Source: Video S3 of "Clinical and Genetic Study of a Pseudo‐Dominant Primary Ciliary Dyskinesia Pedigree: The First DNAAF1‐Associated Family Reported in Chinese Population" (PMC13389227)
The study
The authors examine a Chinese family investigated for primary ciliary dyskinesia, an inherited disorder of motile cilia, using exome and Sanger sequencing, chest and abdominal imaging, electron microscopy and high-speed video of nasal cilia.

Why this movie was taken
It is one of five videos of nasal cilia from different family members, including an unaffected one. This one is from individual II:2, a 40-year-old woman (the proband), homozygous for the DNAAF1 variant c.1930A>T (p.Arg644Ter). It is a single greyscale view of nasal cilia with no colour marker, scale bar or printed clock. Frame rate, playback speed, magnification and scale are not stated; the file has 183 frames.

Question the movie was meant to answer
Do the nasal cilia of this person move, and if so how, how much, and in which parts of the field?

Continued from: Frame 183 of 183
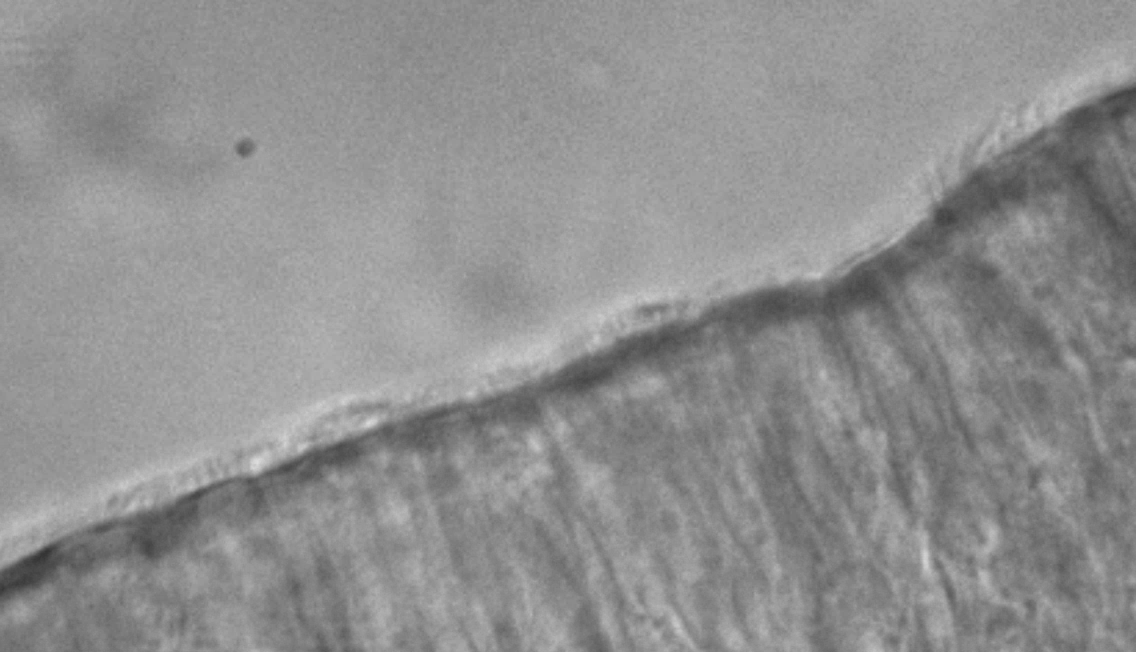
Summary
Dynein arms, which DNAAF1 helps assemble in the cytoplasm, slide axonemal doublets to bend airway cilia; a coordinated field of cilia then moves mucus. This epithelium has built its cilia, yet most show no visible stroke from frame 1 to 183. Movement is strong over only about a seventh of the visible surface and detectable over a little more than a quarter. One slope patch alternates between a low arch and a flattened tuft about every 12 frames. The dip-side end leads and the far end follows most of a cycle later, so a short wave crosses the patch but never leaves it. The excursion is small at first, strong from about frames 45 to 80, weak from about 85 to 115, when the two ends lose their timing, and strong again to the end. On the raised shoulder, shaft tips swing along the surface by roughly a fifth to a third of a shaft's length, with a loose period near 14 to 15 frames. A faint third site beside the dense tuft repeats about every 20 frames. The tissue only creeps slowly, so drift does not explain these rhythms. Active bending by some assembled dynein arms is the best reading; different periods in separate patches make rocking by one hidden source unlikely, though not impossible.

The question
Some cilia move. The slope patch beats shallowly and regularly, the shoulder cilia swing clearly but irregularly, and the fringe over the rest of the slope, the dip and the dense tuft stays at noise level, though fine motion could be missed where shafts are unresolved. The same measure finds beating every 5.5 frames or so in the unaffected husband (II:1), local movement in II:3, and none along the ciliated edge in III:1 and III:2, so this field holds more residual movement than those two. If the films share a frame rate, the slope patch beats at a little under half the husband's frequency. Without that rate or a scale, I cannot give hertz or micrometres. The round particle is fixed and reports nothing; a faint body in the fluid only wanders slowly. The four other films carry captions for the other relatives, which leaves II:2 for this one, but one field cannot represent the whole nose or link the pattern to DNAAF1.

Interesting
First, the slope patch keeps a regular period and an internal wave while its bend is small. Its oscillator may work with too few arms to bend fully. I am fairly sure of the rhythm and wave and unsure of the cause; recording at a known frame rate, with DNAH5 and DNALI1 staining of the same cells, would test it.

Second, the excursion weakens around frames 85 to 115 and then recovers. The dip-side end cycles slightly faster and appears to gain one whole cycle on the far end, so a phase slip between loosely coupled cilia explains most of the loss. I have moderate confidence, because this happens once; longer recordings should show repeated slips.

Third, moving cilia sit close to a still, dense tuft. Cells may differ in how many arms they assemble, or mucus or damage may hold the tuft. I am fairly sure of the contrast and unsure of the reason; washing off mucus, reculturing at an air–liquid interface and comparing with the unaffected relative would separate these.

